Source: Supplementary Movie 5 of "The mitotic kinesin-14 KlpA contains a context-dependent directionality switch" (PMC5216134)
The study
The authors use purified proteins and TIRF microscopy to study how KlpA, a mitotic kinesin-14 motor from the fungus Aspergillus nidulans, behaves on microtubules in different arrangements. There are no cells in this movie.

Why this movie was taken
It is a microtubule-sliding assay with full-length KlpA, which is unlabelled and so not visible. Track microtubules (red, TMR) are fixed to the coverslip; KlpA is bound to them, then cargo microtubules (green, Alexa 488) are added and unbundled ones washed away. Motility buffer contains 1 mM ATP. Both kinds of microtubule are polarity-marked, with a bright plus end and a dim minus end. The movie is of the antiparallel orientation of cargo and track. Single overlay panel; red is visible in the first frame but not in the last, and the paper does not say why. One frame per second, clock printed from 00:00 to 02:36 (min:sec). Scale bar 5 µm.

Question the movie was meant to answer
Does the cargo microtubule change position relative to the track microtubule over time, and if so, in which direction relative to the marked ends?

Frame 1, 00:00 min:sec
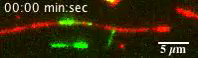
The system is a reconstituted microtubule pair bridged by KlpA, an unlabelled kinesin-14 visible only through what it does to the filaments. Kinesin-14s typically pair an ATP-hydrolysing motor domain with an N-terminal tail that binds a second microtubule independently of ATP, so one molecule can both crosslink and slide. In spindles, they generally organise poles and oppose outward-sliding kinesin-5.

The TMR track is fixed to the glass with its bright plus end toward the scale-bar side; its dim lattice leaves the field the other way, so its minus end is not in view. The Alexa 488 cargo lying on it, roughly 5 µm long, has its bright plus end facing the opposite way, confirming an antiparallel pair. Its dim minus end lies about 13 µm from the track's plus end.

In this geometry, heads walking on either filament drive sliding in the same direction. Minus-end-directed motors would move the cargo toward the track's minus end, its own plus end leading; plus-end-directed motors would do the reverse.

The cargo is bound, probably through KlpA since unbundled filaments were washed away, but one frame cannot show motion. A second cargo touches the track at a steep angle, and a third lies off it, offering a possible positional reference if it stays still.

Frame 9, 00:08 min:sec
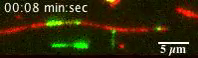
KlpA is sliding the cargo along the track toward the track's minus end, with the cargo's own bright plus end leading. That is the direction expected if the heads step toward minus ends in this antiparallel pair. Both cargo ends advance about 1.8–2.1 µm in 8 s, but not evenly: they move at roughly 0.3–0.35 µm/s until 00:04, stand still until 00:06, then move on. Because both ends stop and restart together, the filament is probably held as a whole by a brief snag or by motors failing to engage. The cargo keeps its length, so this is transport rather than growth at one end and loss at the other. The detached cargo stays put, ruling out stage drift. The absence of reversals argues against diffusion and suggests that several ATP-hydrolysing KlpA molecules share the load, though their number cannot be seen.

The steeply angled cargo stays tethered at one end while its free end swings, so that contact probably acts as a pivot. By 00:07 an Alexa 488 spot appears near the track's plus end, either a short cargo or the first contact of a longer one. The TMR signal of that end falls sharply by 00:08, perhaps because a loosely held track end tips away from the glass.

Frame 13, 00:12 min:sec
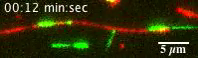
KlpA keeps sliding the antiparallel cargo toward the track's minus end, plus end leading: both ends advance about 1.4 µm in 4 s, roughly 0.35 µm/s, in fairly even steps from second to second. This is close to the rate before the brief stall, so the motors have regained their earlier pace rather than accelerated. The cargo's length is unchanged and the detached cargo stays still.

Near the track's plus end, the Alexa 488 spot proves to be the tip of a long second cargo. Its bright plus-end segment fills in by 00:10, then its dim lattice appears at 00:11–00:12, overhanging the track's end and leaving the field. The filament probably settles into the thin TIRF illumination as KlpA crosslinks it along the track. The track's own TMR plus-end segment, almost lost at 00:08–00:09, recovers by 00:11, so that end was not removed; it probably tilted and was brought back to the glass. The second cargo too is antiparallel, and its leading tip moves the same way at a similar speed.

The pivoting cargo still swings without its contact shifting.

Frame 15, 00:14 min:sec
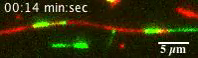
KlpA continues to slide the main antiparallel cargo plus end first toward the track's minus end. Both of its ends advance roughly 0.8–0.9 µm in 2 s, about 0.4 µm/s, though two seconds are too few to claim a real increase. The cargo follows the track's gentle bend as it goes, which suggests crosslinks along the overlap rather than at a single point.

The second cargo now lies directly over the track: its plus-end segment sat slightly to one side at 00:12 and aligns by 00:13. The track's plus-end tip also shifts sideways, by about 0.2 µm, as the two come together, so this end is not firmly held by the glass. KlpA is probably zipping the two filaments together, supporting the earlier idea of progressive crosslinking. The cargo's tip also advances about 0.7–0.8 µm, lengthening the overlap from the track's plus end to roughly 4 µm and drawing its dim lattice onto the track.

The pivoting cargo keeps its contact while its free end fades, probably tilting out of the TIRF field. The detached cargo remains still.

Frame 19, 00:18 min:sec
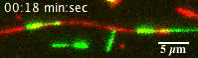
KlpA is still sliding both antiparallel cargos toward the track's minus end, each with its own plus end leading. The main cargo advances about 0.9–1.1 µm in 4 s, or 0.25–0.3 µm/s, below the 0.4 µm/s read over the previous two seconds. The rate more likely fluctuates around a steady value than climbs.

The second cargo covers about 1.2 µm, so its overlap with the track lengthens from roughly 4 to 5.3 µm. It moves no faster than before, suggesting that sliding speed is set mainly by the motors' stepping rate rather than by how many KlpA molecules fit in the overlap, though motor number is unseen. For the related kinesin-14 Ncd, sliding speed was likewise independent of microtubule length (PMC5992172).

The pivoting cargo's free end brightens sharply by 00:18 while its contact stays put, so the filament has probably tilted back toward the glass into the TIRF field. Such freedom fits a point-like tether, with too little overlap for KlpA to align it.

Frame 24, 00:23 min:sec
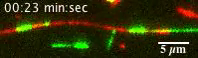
KlpA keeps driving both antiparallel cargos toward the track's minus end, each with its own plus end leading, without pauses or reversals. Both ends of the main cargo advance about 1.6–1.7 µm in 5 s, or 0.32–0.34 µm/s, in fairly even steps. This again fits a rate that fluctuates around a steady value.

The second cargo covers about 1.3 µm, lengthening its overlap with the track from 5.3 to about 6.7 µm. Far from speeding up, it seems a little slower after 00:20, though this is near measurement error. This supports the idea that additional overlap does not add speed. If more KlpA does engage there, the extra molecules probably contribute crosslinking or force rather than velocity.

The steeply angled cargo dims along its length at 00:20 and fluctuates afterwards, its contact fixed, consistent with tilting about a tether. The second cargo's tip is now only about 2 µm from that contact, so the two may soon meet.

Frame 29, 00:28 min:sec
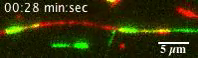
KlpA continues to slide both antiparallel cargos toward the track's minus end, plus ends leading, without pauses. Both ends of the main cargo advance about 1.7 µm in 5 s, or 0.34 µm/s, matching the previous interval and supporting a steady rate.

The second cargo's tip covers about 1.5–1.6 µm, or 0.31 µm/s, so the slight slowing suggested after 00:20 was not sustained. Although this cargo's minus end is out of view, the rear of its bright plus-end segment advances with the tip, so the filament is being transported rather than growing. Its overlap with the track reaches about 8.3 µm while the main cargo's stays near 5.5 µm, yet the gap between them hardly changes. Near-equal speeds at unequal overlaps again fit velocity set by KlpA's stepping rate, though motor density is unseen.

The steeply angled cargo remains tethered at the same point, faint and swinging. The second cargo's tip is now about 0.6 µm away, so whether that tether obstructs sliding should soon be tested.

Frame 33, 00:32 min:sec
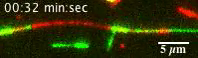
KlpA slides the second antiparallel cargo past the tethered, steeply angled microtubule with no visible stall. The cargo's plus-end tip meets the contact at about 00:30 and is roughly 0.6 µm beyond it by 00:32. The tip and the rear of its bright segment both advance about 1.3 µm in 4 s, or 0.3 µm/s, matching the previous interval. The obstacle question thus has a provisional answer: this tether does not block sliding. A microtubule has many protofilaments, so KlpA could keep stepping on those left free, or the tether may be held by the glass beside the track. The angled filament is neither swept along nor aligned; its free end flares at 00:29 and then dims, continuing to tilt in the TIRF field.

The main cargo's minus end also advances about 1.2–1.3 µm, while its plus end reaches the edge of view. From here its trailing minus end must report its motion. The second cargo's overlap is now about 9.7 µm, still with no gain in speed.

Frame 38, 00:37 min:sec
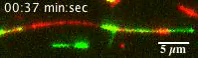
KlpA keeps both antiparallel cargos moving toward the track's minus end, plus ends leading. The second cargo's tip advances about 1.6 µm in 5 s, or 0.33 µm/s, and the main cargo's trailing minus end about 1.5 µm, or 0.3 µm/s. The gap between them therefore stays near 12.6 µm even though the second cargo's overlap has reached about 11 µm.

The second cargo's dim minus end enters view at about 00:35 and follows the rest of the filament inward, putting its full length near 15 µm. With both ends visible, its transport can now be checked directly. About 4 µm still overhangs the track's plus end, staying straight and in line, as expected for a stiff filament held along the overlap.

The angled microtubule keeps its contact while the cargo tip moves about 2 µm beyond it, strengthening the view that this tether does not obstruct sliding. Its free arm swings and dims, probably tilting away from the glass.

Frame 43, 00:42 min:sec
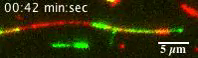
KlpA continues to drive the second antiparallel cargo toward the track's minus end, plus end leading. Its tip advances about 1.5 µm and its minus end about 1.7 µm in 5 s, roughly 0.30–0.34 µm/s. With both ends now in view, their matched motion and the nearly constant length near 15 µm directly confirm transport of an intact filament. The overhang beyond the track's plus end shrinks from about 4 to 2 µm as overlap grows to roughly 12.5 µm, still without a gain in speed.

The main cargo breaks the earlier pattern: its minus end advances only about 0.5 µm, near 0.1 µm/s, so the gap between the cargos narrows by about 1 µm. Shared ATP or buffer conditions cannot explain slowing in just one filament. A local cause is likelier, perhaps an obstacle or the track's end outside the field.

The second cargo's bright segment has now cleared the angled microtubule's contact, which remains in place, further evidence that this tether does not obstruct sliding.

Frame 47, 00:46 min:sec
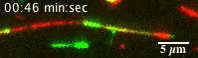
KlpA has the main cargo sliding at full speed again: its minus end advances about 1.5 µm in 4 s, near 0.37 µm/s, in fairly even steps toward the track's minus end. The near-stall before 00:42 was therefore real but transient, like the shorter one at 00:04–00:06. This weakens the suggestion that the cargo had reached the track's end; a brief local snag is more likely. The gap between the two cargos is again nearly constant, at about 11.7 µm.

The second cargo moves plus end first at a similar rate, both ends covering about 1.3–1.5 µm while its length stays near 15 µm. Only about 0.6 µm of its minus end still overhangs the track's plus end, and the overlap is about 14 µm, with no clear gain in speed.

The last few micrometres of the track, with the cargo bundled to them, swing sideways: the tip shifts about 0.6 µm, mostly between 00:45 and 00:46, without moving lengthwise. The lattice nearer the angled microtubule stays in place, so the track is anchored there but loose at its plus end. Sliding continues through the swing, so the KlpA crosslinks evidently tolerate it. The angled microtubule's contact is unchanged.

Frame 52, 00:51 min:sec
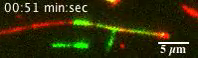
KlpA has pulled the second antiparallel cargo entirely onto the track and is still sliding it toward the track's minus end, plus end leading. The cargo's dim minus end draws level with the track's plus end at about 00:48–00:49 and lies roughly 1 µm inside it by 00:51. Its tip covers about 1.6 µm in 5 s, or 0.32 µm/s, with no stall as the overhang disappears.

From here the overlap should equal the cargo's length of nearly 15 µm and stop growing. Motion over the last two to three seconds at an unchanged rate is early evidence that KlpA's stepping, rather than an energetic gain from adding crosslinks, drives the sliding.

The main cargo's minus end keeps pace, or moves slightly faster, until it leaves the field at about 00:50, so its later behaviour cannot be followed.

The angled microtubule's free arm brightens at 00:50–00:51, probably by tilting back toward the glass, while its contact holds.

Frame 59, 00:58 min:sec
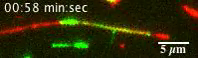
KlpA is still sliding the second antiparallel cargo toward the track's minus end, plus end leading, even though the cargo now lies wholly on the track and can gain no more overlap. Its tip advances about 2.1–2.2 µm in 7 s and its dim minus end about 2.1 µm, roughly 0.3 µm/s, without a stall or reversal. Overlap stays at the filament's length, just under 15 µm, throughout. This strengthens the early evidence from 00:51: gaining crosslinks is not needed to sustain motion, so ATP-driven stepping by KlpA heads is the likelier engine.

The departing cargo leaves about 3 µm of track uncovered, the whole bright TMR plus-end segment and a little dim lattice behind it. The track's end drifts slightly sideways but not lengthwise, so the sliding belongs to the cargo alone. The end also does not spring back to its original line once the cargo has left it, so the cargo is not what holds it there; it has probably settled on the glass. Whether KlpA remains on the vacated lattice cannot be seen.

The angled microtubule's contact is unchanged while its free arm dims again, consistent with continued tilting. The cargo's minus end, about 6 µm away, should reach that contact in roughly 20 s.

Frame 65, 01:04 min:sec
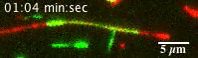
KlpA continues to slide the second antiparallel cargo plus end first toward the track's minus end, at the same or a slightly higher rate. Its tip advances about 2.1 µm and its dim minus end about 2 µm in 6 s, or 0.33–0.36 µm/s, without a pause. The filament has now been sliding for some 15 s wholly on the track, at a constant overlap near 15 µm. Over that time the rate has not decayed, as expected if ATP-driven stepping, rather than crosslink gain, powers the motion.

About 5 µm of the track's plus-end side is now exposed, including dim lattice behind the bright TMR segment. The cargo's minus end lies about 4 µm from the angled microtubule's contact and should reach it in about 12 s. That contact holds while its free arm brightens sharply at 01:03–01:04, probably tilting back toward the glass.

A short Alexa 488 filament appears at 01:02 over 1 µm to the side of the track and stays put. It probably settled from solution, and it shows no sign of being bundled to this track.

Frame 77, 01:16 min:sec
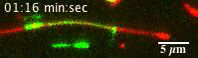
KlpA is still sliding the second antiparallel cargo toward the track's minus end, plus end leading. Its tip and dim minus end each advance about 3.4–3.5 µm in 12 s, or 0.29 µm/s, in fairly even steps and with overlap still near 15 µm. The slightly higher rate at 01:04 was therefore not sustained. The filament has now moved nearly 30 s wholly on the track without clear decay, which further supports ATP-driven stepping as the engine.

The cargo's bright plus-end segment follows the track's bend and draws alongside the short filament lying off the track. That filament stays in place, so it is neither captured nor an obstacle.

The cargo's minus end has just reached the angled microtubule's contact, about when predicted, leaving over 8 µm of track exposed. The contact has not moved while nearly the whole cargo slid past, so that filament is probably anchored to the track or glass rather than to the moving cargo. Its continued hold after the cargo clears it would support this.

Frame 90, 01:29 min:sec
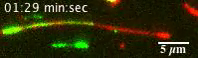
KlpA keeps sliding the second antiparallel cargo toward the track's minus end, plus end leading. The tip and dim minus end advance about 3.6–3.9 µm in 13 s, or 0.28–0.3 µm/s, without a stall or reversal, and the filament's length stays near 15 µm. Sliding has now lasted about 40 s with no further gain in overlap, still with no clear decay, and over 12 µm of track is exposed behind the cargo.

The angled microtubule loses its free arm just as the cargo's minus end clears the contact: the arm shrinks at 01:17 and is gone by 01:18, and the cargo parts from the contact by about 01:19–01:20. A small, stationary Alexa 488 spot remains at the track's edge. Earlier the arm faded for only a few seconds at a time, whereas it now stays absent to 01:29. The timing suggests that the passing end dislodged or broke the filament, or that the filament was partly held by the cargo, although lasting tilt out of the TIRF field remains possible. The spot is probably a fragment still anchored to the track or nearby glass.

The short off-track filament remains still after the cargo's bright segment passes it. The cargo's tip is now almost at the edge of view, so its minus end must soon report the motion.

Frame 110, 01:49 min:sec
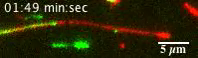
KlpA continues to slide the second antiparallel cargo toward the track's minus end, and the dim minus end now carries the measurement because the plus-end tip passes out of view just after 01:29. That minus end retreats about 5.9 µm in 20 s, or 0.3 µm/s, without a clear pause or reversal. The rear of the bright plus-end segment keeps pace until it leaves view at about 01:41, so the filament is still being transported rather than shortening from its minus end.

Sliding has now continued for about a minute since the cargo came wholly onto the track, at essentially the same speed. That is what ATP-driven stepping by KlpA predicts, and it suggests that enough motors stay engaged throughout, though overlap can no longer be measured directly.

About 18 µm of track is exposed behind the cargo. The angled filament's residual spot persists at its edge, so something there is held by the track or glass. Its free arm has now been absent for about half a minute, against a few seconds at most before, so it has more likely broken off or detached than tilted. At this rate the cargo's minus end should leave the field near 02:20.

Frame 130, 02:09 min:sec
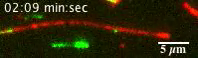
KlpA is still sliding the second antiparallel cargo toward the track's minus end, now somewhat faster: the trailing minus end covers about 7 µm in 20 s, or 0.35 µm/s, without a visible pause or reversal. That is above the 0.3 µm/s of the previous interval but within the range seen earlier, so it probably reflects fluctuation around a steady rate, perhaps from differences in motor engagement or drag along the track. After some 80 s wholly on the track, sliding still shows no decay, which fits sustained ATP-driven stepping.

A brighter TMR patch in the track lattice, already discernible beneath the cargo, stays in place as the minus end passes it near 01:59. This gives an internal check that this part of the track is fixed and only the cargo moves. About 25 µm of track is now exposed.

The angled filament's residual spot also holds its position. With only about 2 µm left to travel, the cargo's minus end should leave view near 02:15, earlier than the 02:20 predicted.

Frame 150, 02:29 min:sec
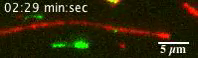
KlpA carries the second antiparallel cargo out of view toward the track's minus end, still without any sign of stalling. The cargo's trailing minus end covers about 0.8–0.9 µm from 02:09 to 02:12, near 0.3 µm/s, and is gone by 02:16, close to the 02:15 predicted. Since drawing level with the track's plus end at about 00:48, it has crossed nearly 28 µm of track in about 86 s, averaging 0.32 µm/s. That constancy, with no overlap to gain, is what ATP-driven minus-end-directed stepping between antiparallel filaments predicts. It does not show how KlpA behaves on a single microtubule.

From 02:16 the visible track is bare of cargo and nothing further moves. The track keeps its position and plus end, and the angled filament's residual spot and off-track filaments stay put. Unlabelled KlpA may still occupy the lattice, but without a cargo its activity has no readout.

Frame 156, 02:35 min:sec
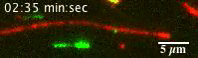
With no antiparallel cargo left on the visible track, KlpA has nothing here to report its activity, and no sliding is seen from 02:29 to 02:35. The track's plus end, its lattice patch and the residual Alexa 488 spot hold their positions. The TMR track is still plainly visible, so if its signal is missing from the last frame, the loss is abrupt and not gradual bleaching or depolymerisation.

The detached cargo creeps roughly 0.2–0.3 µm along its own axis, opposite to the earlier sliding, probably because it is loosely held on the glass. It is therefore not a perfectly fixed reference, though the stationary track shows this is not stage drift.

The movie's question is answered: both antiparallel cargos moved toward the track's minus end, their own plus ends leading, at about 0.3 µm/s. That fits minus-end-directed stepping by KlpA, but does not show which filament its heads walked on.

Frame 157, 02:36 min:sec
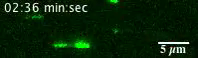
The microtubule system itself does not visibly change in this last second: the detached cargo, the short off-track filament and the residual Alexa 488 spot all hold their positions, and no new cargo arrives for KlpA to slide. What disappears is the whole TMR signal. The track, the separate TMR filament and the TMR spot beside the track all vanish together, along with the TMR background haze, and the object that carried both labels now shows Alexa 488 alone.

Disassembly cannot explain this. Some kinesin-14s, such as yeast Kar3, can shorten microtubules, but end-on loss would take far longer than one second to remove over 25 µm of track and would not darken the background. The TMR channel is probably simply missing from this frame, for instance because its recording ended one frame earlier. The frame therefore says nothing about the track's state and leaves the sliding result unchanged.

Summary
KlpA, an unlabelled kinesin-14, is seen only through the microtubules it moves. Kinesin-14s typically bind one filament with a tail and step along another with ATP-driven heads, so they can crosslink and slide. Here two antiparallel cargos slid along one track toward its minus end, each with its own plus end leading, at about 0.3 µm/s. The first, about 5 µm long, moved from the start, paused at 00:04–00:06, almost stalled around 00:37–00:41, and left view at about 00:50. The second, about 15 µm long, settled onto the track's plus end from about 00:07. Its overlap grew until 00:48–00:49, when it lay wholly on the track. It kept sliding at a similar rate until its minus end left at about 02:15. Cargo lengths stayed constant while both ends were visible, so filaments were transported rather than growing or shrinking. The TMR signal vanished at 02:36 all at once, probably a missing channel rather than disassembly.

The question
Yes: both antiparallel cargos change position, moving away from the track's bright plus end toward its minus end, with their own bright plus ends leading. This is the direction expected of minus-end-directed stepping. The movie answers the question clearly. The frames at 00:00, 00:23 and 00:46 show the first cargo leaving and the second advancing; 00:46 to 01:29 shows the second moving inward with its whole length on the track. The track's minus end is outside the field, so its direction is inferred from the marked plus end. In the study's companion movie of a parallel pair the cargo stays in place for as long, so crosslinking by KlpA alone does not make a cargo travel; orientation matters. The evidence here is two cargos on one track, without an ATP-free control, and does not show which filament the heads walk on. It also cannot be extended to single microtubules, where KlpA is reported to move toward the plus end, probably because tail and heads then share one filament (PMC11055046).

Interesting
Speed barely depended on overlap: it stayed near 0.3 µm/s from about 5 to 15 µm, and after overlap stopped growing. KlpA's stepping rate probably sets velocity, rather than motor number or crosslink gain. The rate also matches the 0.31 µm/s reported for microtubules gliding on surface-held KlpA (PMC11055046), whereas the kinesin-14 Ncd slows from about 0.27 to 0.06 µm/s when its tails can slip along a microtubule (PMC5992172). KlpA's tails may therefore grip better. I am fairly confident of the steady speed and less so of the grip, since motor density is unseen. Labelled KlpA and titrations of KlpA and ATP would test this.

The second cargo passed the angled microtubule's contact from about 00:30 to 01:19 without stalling. The angled filament's arm vanished for good at 01:17–01:18, just as the cargo's minus end cleared it, leaving a stationary spot. Sliding may tolerate crossing filaments, perhaps using free protofilaments, and the passing end may have dislodged or broken this one. The passage and timing are certain; the cause of the loss, and whether the tether sat on the track or the glass, are not. Defined crossings or roadblocks, viewed in three dimensions, would test it.

The track's plus-end region shifted sideways by about 1 µm in two main steps, at 00:11–00:14 as the second cargo landed and at about 00:43–00:46 as its overhang ran out. Its end hardly moved lengthwise, and the lattice near the angled contact stayed put, so only the last few micrometres were loose. One end of a separate TMR filament also shifted by about 1 µm, so loose attachment is not peculiar to this track. The new position persisted after the cargo had left that end, so the cargo may have prompted the swing but did not hold it there. Comparing tracks without cargo, or with firmer anchoring, would help.

